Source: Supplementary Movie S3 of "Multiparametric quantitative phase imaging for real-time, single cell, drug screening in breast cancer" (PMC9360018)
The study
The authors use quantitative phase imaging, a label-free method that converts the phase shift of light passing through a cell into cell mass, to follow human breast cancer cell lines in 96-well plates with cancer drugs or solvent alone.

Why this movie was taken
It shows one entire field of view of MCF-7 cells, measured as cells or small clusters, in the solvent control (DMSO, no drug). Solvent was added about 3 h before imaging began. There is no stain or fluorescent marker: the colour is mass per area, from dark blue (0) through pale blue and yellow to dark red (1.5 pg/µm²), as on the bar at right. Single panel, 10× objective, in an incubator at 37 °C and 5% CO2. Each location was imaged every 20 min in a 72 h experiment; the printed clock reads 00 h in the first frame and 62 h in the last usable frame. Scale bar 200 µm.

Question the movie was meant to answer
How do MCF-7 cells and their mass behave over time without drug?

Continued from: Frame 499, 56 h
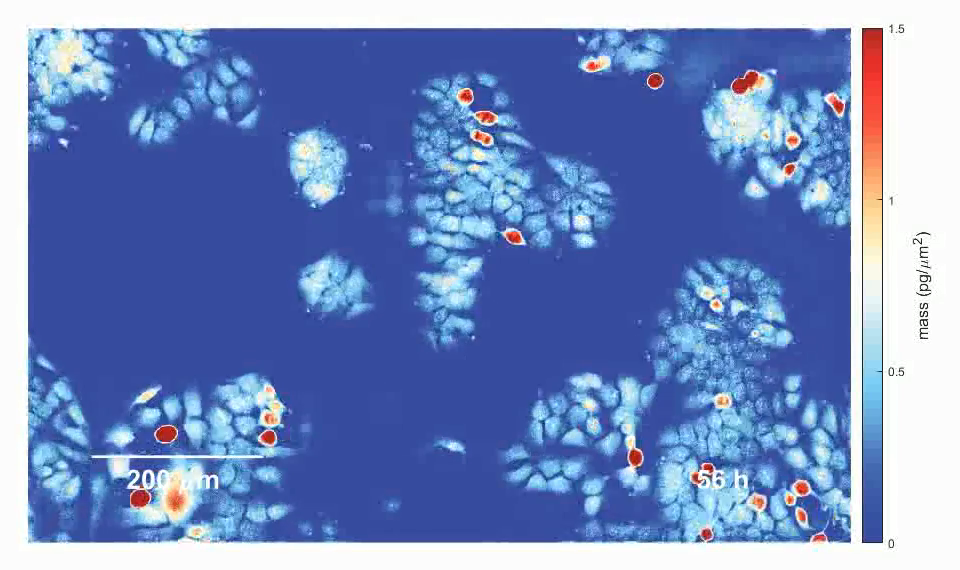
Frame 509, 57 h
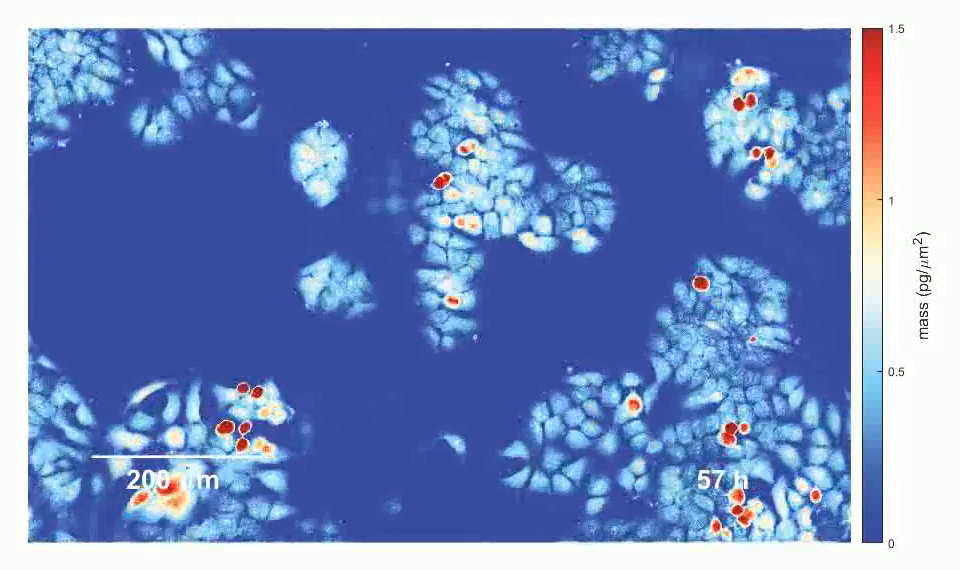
Without drug, the cells' burst of division reaches the lower-left island. A large round cell there splits within about 20 min and its daughters flatten by the next time point; then a group on the right flank rounds nearly together, and several are paired daughters by 57 h. Cells on this same flank divided from 37 to 40 h, about 17 to 19 h earlier, so this is probably their next cycle; the island's divisions around 44 h belonged to other members. A round cell beside the dense pile also divides, and one daughter seems to merge with the pile, supporting growth by stacking.

Where the sheet meets the island above, one cell rounds, divides and flattens in under an hour. Its neighbour then rounds and gives three dense bodies, perhaps a multipolar division or daughters beside another mitotic cell. In the upper-middle island, division shifts from the top to the left flank.

A tiny dense body in the island above the sheet persists, smaller than a daughter and possibly an apoptotic fragment; death remains unproven. The isolated sister cell spreads into a crescent again.

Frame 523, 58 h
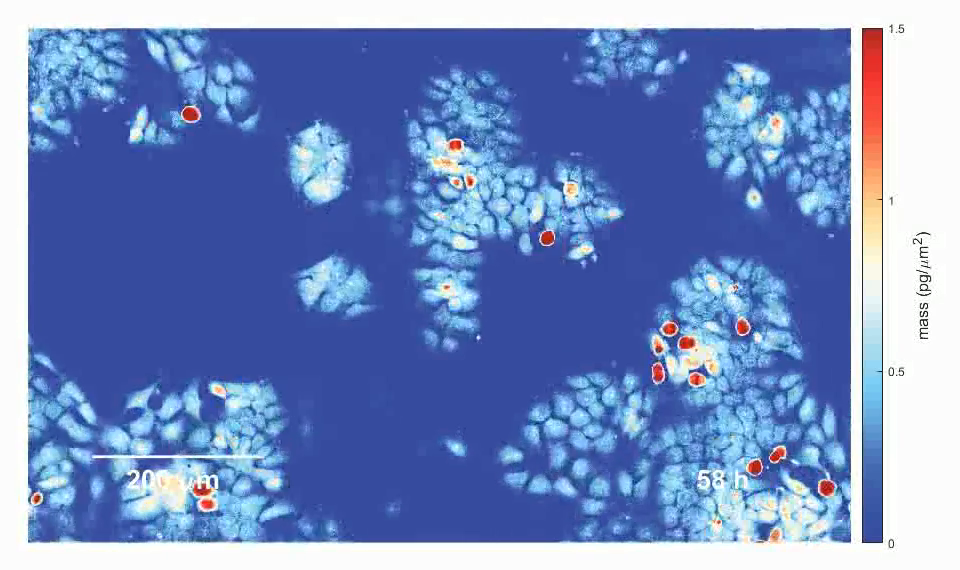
Without drug, related MCF-7 cells again divide together. In the upper-middle island's right lobe, apparently the former group right of centre, four or five cells round together, several split into pairs and most flatten by 58 h. After divisions at 20 to 23 and 38 to 43 h, this again suggests a cycle of about 17 to 20 h, with clock timing partly inherited.

The island above the sheet continues its latest round. Its top-left cell divides and respreads, then one left-flank cell shows a dense central bar, possibly a metaphase plate, before daughters appear there. Neighbours follow, leaving about six dense bodies. In the sheet, a rounded cell stays tethered by a thin strand, probably a retraction fibre that can guide respreading, then divides.

A large round cell within the lower-left pile becomes two bodies, supporting stacked, cycling cells. The three dense bodies at the sheet's edge became one large and one small before flattening; daughters may have fused, but this is unproven. The tiny dense body on the island's right side has paled to a small light spot, lasting over two hours without growing or pairing, as a fragment would; death remains unproven.

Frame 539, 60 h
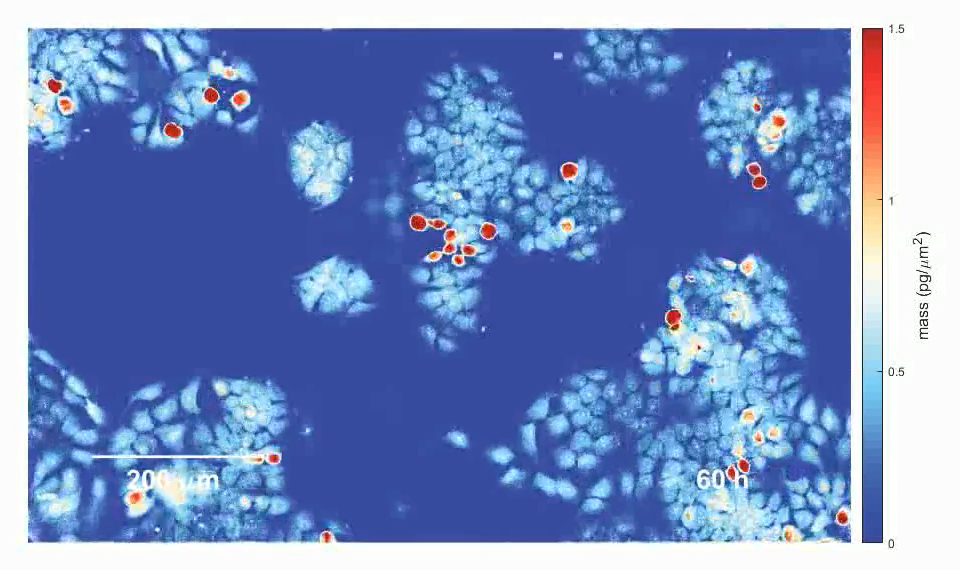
Without drug, the island above the sheet completes the peak of its latest round of division. By 59 h about ten dense mother and daughter cells ring a gap on its left flank; by 60 h most have flattened and the gap is gone. The gap was probably opened by cells pulling in their edges to round up, then refilled as daughters spread, so rounding loosens the epithelium only briefly.

In the upper-middle island, division moves to the waist above the lower lobe, with about eight dense bodies by 60 h. This region divided near 41 h, so the spacing is roughly 18 to 19 h, close to the earlier estimate. In its right lobe, a teardrop-shaped cell with a thin process rounds, divides and respreads within about an hour.

Upper-right edge neighbours divide in succession, and a large round cell beside the lower-left pile splits. The lower-central island is quiet after its wave, and the isolated sister cell remains undivided. No death is clear.

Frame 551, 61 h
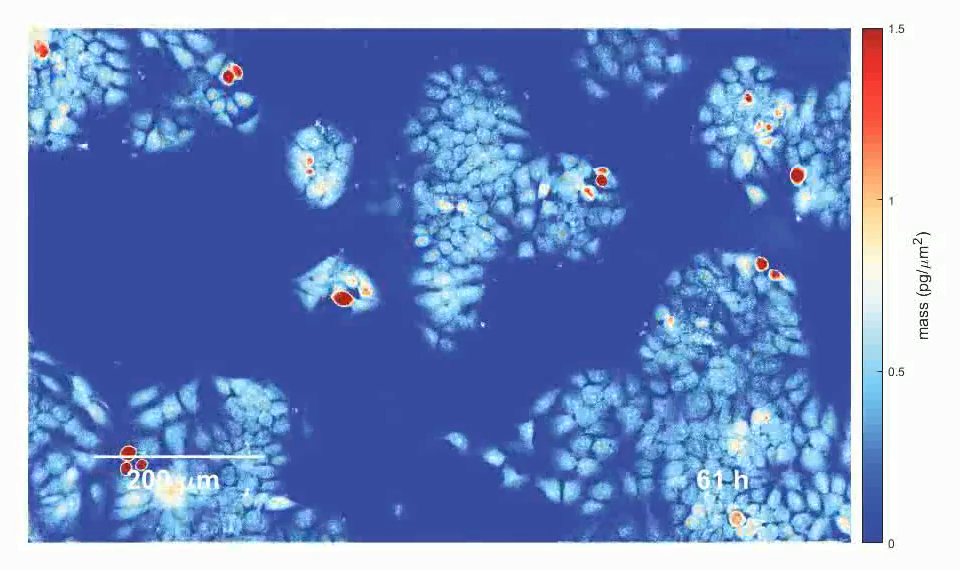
Without drug, the upper-middle island's waist completes its division burst: dense bodies fall from about eight to one left-flank pair within 20 to 40 min, and all are nearly flat by 61 h, leaving more, smaller cells in place.

Division passes to other colonies. The left-hand small central group ends a long pause: after dividing between 20 and 32 h it showed no rounded cell for about 28 h and added little mass, while neighbouring colonies divided every 17 to 20 h. Now two of its cells round almost together; one becomes two daughters that flatten while a larger neighbour stays round. Some of its cells had probably left the cycle for a time, then returned. The compact upper-left cluster develops a small dense pair, about 15 h after its last burst began, perhaps its fastest relatives starting again. In the right lobe, four cells round and divide one after another, the early daughters flattening before the late cells split.

In the lower-left island, one cell rounds, a neighbour follows and the first splits, which explains three dense bodies without multipolar division. On the island above the sheet, one cell at the top edge becomes two, and left-flank daughters respread. A tiny dense body remains there, possibly a fragment; death is unproven.

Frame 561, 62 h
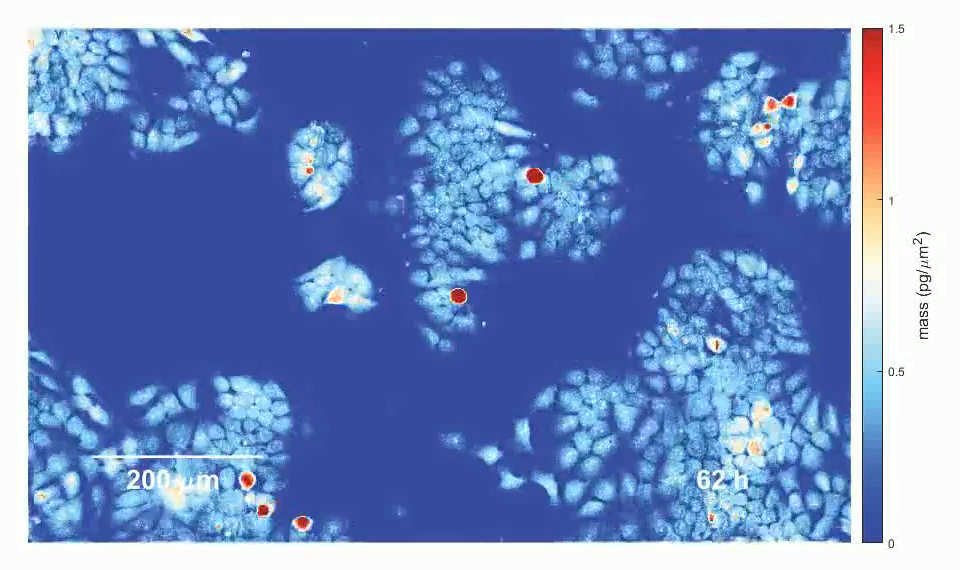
Without drug, the MCF-7 cells are still cycling at 62 h, each colony handing division on to its next members. At the upper-right edge, a large round cell elongates, splits into two and has nearly flattened within the hour. In the island beside it, another dense cell becomes lobed, then two bodies joined by a narrow bridge, probably cytokinesis in progress. The large cell in the left-hand small central group also divides, and its daughters are respreading.

Near the border with the sheet, one rounded cell shows a dense central bar, probably a metaphase plate seen edge-on. In the upper-middle island, two single cells have rounded, perhaps late members of its burst. The round cell at the lower-left island's edge gives way to three dense bodies, probably daughters and a rounding neighbour. The compact upper-left cluster keeps small dense bodies without a burst, weakening my suggestion that it was restarting.

The two isolated sisters end undivided: the first crescent cell is a compact trace with roughly an eighth of its mass at 08 h, and the other has flattened into a faint patch. From scattered singles, pairs and small islands, repeated division has built large islands with open dish still between them. The first crescent cell is the strongest candidate for slow decline, but no death is proven.

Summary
MCF-7 cells build mass while spread flat, then retract and round up, which concentrates their mass to the top of the scale. They split, and the daughters usually flatten beside their neighbours within one to two hours. Scattered singles, pairs and small islands at 00 h repeated this throughout the movie, with the first division already visible by 01 h. The lower-right sheet divided in bursts at 01 to 05, 17 to 24, 35 to 41 and 55 to 60 h, and the island above it joined the last three. Other colonies kept their own timing: the group right of centre at 20 to 23, 38 to 43 and 57 to 61 h, the lower-central island at 08 to 16, 28 to 36 and 46 to 57 h, and the compact upper-left cluster at 07 to 09, 26 to 28 and 45 to 48 h. Not every cell cycled: a small central group showed no mitosis from 32 to 60 h, and two isolated sisters born by 05 h never divided again. Rounding opened gaps that daughters usually refilled. Islands grew from within and merged: the upper-right pair touched by 32 h, and the lower-central island had joined the lower-right sheet by 57 h. At 62 h cells were still dividing, with open dish left and no proven death.

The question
Without drug, MCF-7 cells proliferate and spread into enlarging islands. The movie answers clearly for division: compare the sparse field at 00 h with 32 and 62 h, while 49 and 57 h show bursts in progress. For mass it gives an estimate. Covered area rises about 4.2-fold and displayed mass about 3.6-fold in 60 h, from roughly 24 to 88 ng, so mass doubles about every 32 to 33 h. Mean mass per area falls by about 15%. Mass therefore grows more slowly than the 17 to 20 h spacing of bursts would predict if every cell doubled its mass before dividing. Paused cells explain part of this, and dividing cells also shrink: rounded cells fall from about 15 to 14 µm across. These values are approximate, because the scale saturates on round cells, background correction may underestimate crowded sheets and cells cross the field edges. Bright rounding is redistribution, not sudden growth. Death was rare or absent as far as could be judged. Without a drug-treated field or an untreated one, neither drug effects nor DMSO's own effect can be judged.

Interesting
First, colony-mates divide close together, at intervals of about 17 to 20 h, slightly shorter than the 20 to 22 h reported for untreated MCF-7 cells [PMC2747574]. Inherited timing is likely (moderately sure): in other human cancer cells, cycle lengths are correlated between sisters, cousins and even second cousins [PMC7018508]. Local signalling or mechanics could contribute. Lineage tracking with a FUCCI reporter, comparing sisters with unrelated neighbours, would test this.

Second, some cells stop cycling amid dividing neighbours. The left-hand small central group paused for about 28 h, hardly gaining mass, then divided again, so at least its dividing cells had not left the cycle for good. Of the two isolated sisters, one stayed motile but undivided, and the other shrank in both footprint and mass to about an eighth, which suggests decline (moderately sure of the mass loss, less of its cause). Spontaneous p21-driven arrest occurs in other untreated cultures [PMC5364389]. Mass tracking with p21 staining, EdU uptake and a caspase reporter would separate quiescence, senescence and death.

Third, the compact upper-left cluster and the lower-left pile stayed denser than flat islands for most of the movie yet kept producing mitotic bodies. They are probably stacked cycling cells, perhaps adhering more to each other than to the dish (fairly sure of stacking in the upper-left cluster, where two mother-sized bodies became four lobes, less of its cause). Confocal stacks with nuclear and E-cadherin labels, on differently coated dishes, would test this.

